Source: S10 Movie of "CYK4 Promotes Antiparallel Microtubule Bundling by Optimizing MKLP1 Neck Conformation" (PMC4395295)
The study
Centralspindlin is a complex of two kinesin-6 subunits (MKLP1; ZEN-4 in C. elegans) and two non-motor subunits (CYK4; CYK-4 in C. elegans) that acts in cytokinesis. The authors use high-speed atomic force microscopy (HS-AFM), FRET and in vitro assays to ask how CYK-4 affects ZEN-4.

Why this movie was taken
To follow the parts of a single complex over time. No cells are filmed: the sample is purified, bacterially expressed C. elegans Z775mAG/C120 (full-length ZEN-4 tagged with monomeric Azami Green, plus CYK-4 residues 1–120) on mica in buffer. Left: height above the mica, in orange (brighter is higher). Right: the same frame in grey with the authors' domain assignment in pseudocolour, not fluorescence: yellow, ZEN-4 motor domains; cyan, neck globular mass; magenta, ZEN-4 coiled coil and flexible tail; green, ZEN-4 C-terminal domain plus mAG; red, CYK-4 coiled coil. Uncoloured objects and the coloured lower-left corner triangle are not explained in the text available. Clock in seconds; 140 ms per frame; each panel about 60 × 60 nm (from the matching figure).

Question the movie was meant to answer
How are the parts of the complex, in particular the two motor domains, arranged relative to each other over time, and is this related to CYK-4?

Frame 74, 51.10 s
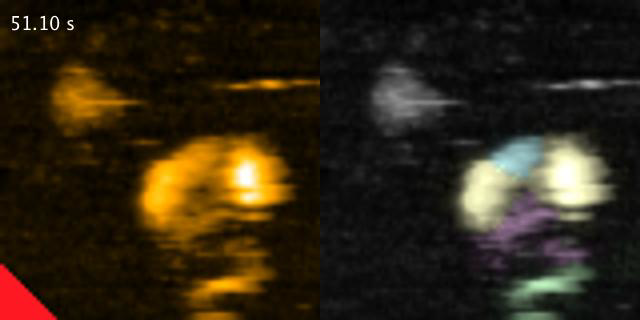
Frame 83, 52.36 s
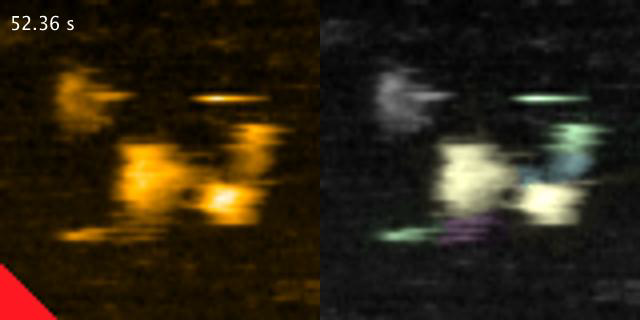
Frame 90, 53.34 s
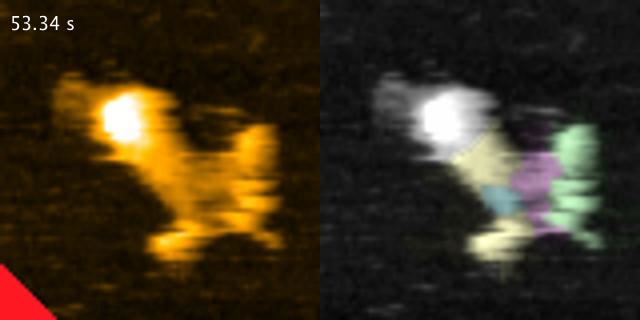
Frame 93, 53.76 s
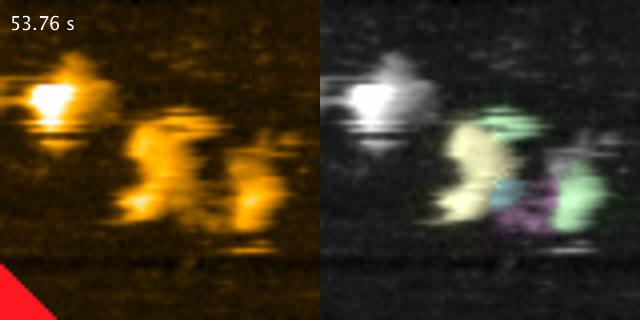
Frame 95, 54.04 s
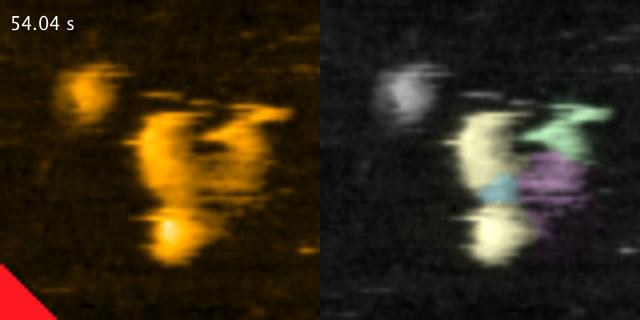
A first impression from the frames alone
After CYK-4 disappears, the tail crosses to the other side of the motor pair, apparently while the motors are splayed. Seen: until about 49.1 s the tail leaves one flank of the motor pair and the CYK-4 coiled coil the other. The tail swings round at 50.3-51.1 s. Diffuse neck/tail/C-terminal material then lies between the splayed motors (51.66 s), and tail or C-terminal material lies on both sides (52.36 s). By 52.92 s the tail leaves the flank where CYK-4 had been, while the taller motor is back near its old position. If motor identity is kept, the flat arrangement has become its mirror image. From about 57 to 60.5 s the motor axis and tail turn together by about another half turn, bringing the tail back to its first side. Inference: CYK-4 and a compact neck may give the head a front and a back, and removing them may let the tail pass between the loosely tethered heads. This would be loss of directional order, which motor spacing alone does not measure and the notes do not describe.

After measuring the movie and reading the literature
Motor protein's tail switches sides after partner leaves
In one filmed ZEN-4 kinesin molecule (1 of 1 that could be tracked cleanly), within about two seconds of its partner CYK-4 coming off, the tail moved to the other side of the two spread motor heads and then stayed there; why it did so is untested.

The flank change is real in one molecule; its cause and route are untested.

ZEN-4 is a kinesin dimer with two heads, a long unusual neck and a floppy tail. CYK-4 binds the neck. On mica the bound complex looks like a dagger, CYK-4 on one flank of the heads and the tail on the other. Does this order fail when CYK-4 leaves?

In S10 the tail is on one flank in 72 of 73 frames while CYK-4 is scored as bound; the exception is a tracking fault. The swing at 50.3-51.1 s is a turn of the whole molecule. The change follows, with the heads 20-25 nm apart: frames 78-83 are split 3:3, and from frame 84 the tail is on the new flank in 84 of 86 frames. Orange height, without tail colours, agrees: +0.46 early, -0.90 after.

The two identical heads did not simply change places: steps in frames 74-88 are at most 6.4 nm, a swap needs at least 11.7 nm, and the same head stays taller through frames 61-83. The later half turn does not restore the first arrangement.

The route is uncertain. The gap alternates between nearly bare mica and 1.2-1.8 nm of material, and head heights do not rise. This favours passage between the heads, but a move under or over them, round one head, or help from the scanning tip remains possible.

CYK-4's role is not shown. Lasting changes number 0 in CYK-4-bound S4, 1 in S10 after dissociation, and at most 2 candidates in ZEN-4 alone in S2. But raw sign changes do not separate the conditions: 12 brief ones in S4 against 9 in S2. ZEN-4 alone without salt keeps one flank for 203 of 203 frames, and S11 panel C reaches wide spacing with no clear lasting crossing. CYK-4 loss is therefore not sufficient; adhesion to mica probably matters. After its one switch the tail stays put for about 12 s, so "loss of directional order" claims too much.

The paper reports wider, more variable head spacing after dissociation and proposes that CYK-4 enforces two-fold symmetry. Fig 6A pictures states before and after, but the flank change is not described or plotted in what I could read; S4 Fig was not available. Nearest paper opened is the source itself; five searches found no other report. What is new is one mirror switch in one molecule, a small extension of a known flexibility. The decisive test is a tag on one head and signed angles over many dissociations.

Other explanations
1. Out-of-plane move: tail or neck goes over or under the heads, or a partial roll about the motor axis (about 22%). For: it gives the same mirror projection, and AFM cannot see under the heads. Against: no height increase, same height order, heads nearly stationary in frames 79-81, material on both flanks. Not excluded.
2. Tail goes round the outside of one head, or the taller head moves past the tail (about 8%). For: tail streaks at lower right in frame 79, and steps of 4.6-6.4 nm by the taller head in frames 82-85. Against: material fills the gap in frames 77, 78, 80 and 81.
3. The motors exchanged places (about 3%). Against: steps of at most 6.4 nm versus at least 11.7 nm, and height order.
4. Mis-assignment or AFM tip drag (about 7%). For: colours are the authors' assignment, the tail is streaky, debris may contaminate frame 77, frame 89 is uncoloured and a bright object lands at 89-93. Against: orange volumes agree before and long after.
Separate from the route: the timing after CYK-4 loss could be chance, or due to a change in adhesion to mica. One event cannot test this.

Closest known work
Nearest: PMC4395295 (opened, source). Same molecule; reports wider, more variable head spacing after CYK-4 loss and a flexible neck. Left as new: one tail flank change with head identity kept, followed by a stable mirror arrangement.
PMC7876049 (opened, passages): CYK4 binding makes MKLP1 heads less flexible and relaxes the off-axis bias in bead assays; shares control of head-head geometry, nothing on tail position in the passages read.
PMC4785793 (opened, passages): HS-AFM of Smc2-Smc4 dimers interconverting in shape; same kind of rearrangement in another protein, no mirror flip in the passages read.
PMC12925526 (not opened, abstract opening only): kinesin-1 is highly flexible and open.
Five searches of openly licensed titles and abstracts found no report of this crossing.

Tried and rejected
Rejected: motor exchange as the cause. CYK-4 absence as a sufficient cause (S1, 203/203 on one flank). Apparent flip with CYK-4 bound at frames 51-53 of S10, a tracking fault. The 57-60.5 s half turn as a return to the original arrangement (the sign stays flipped). Counting all S2 changes as crossings (7 of 9 in or near ambiguous frames by the margins).
Results against the reading: 12 brief sign changes in CYK-4-bound S4; several steps there (83-84, 89-90, 95-96) are not at frames flagged ambiguous, and I did not inspect them one by one. S11-C: negative values at about frames 453-463, where the tracker jumps over 10 nm, and values near zero at 603-617 with wide spacing; neither is resolved as crossing or non-crossing.
Not run: tracking of S11 A and B, clips in S7, and a rate comparison with enough molecules. An asymmetric head tag, the decisive test, does not exist in these data.

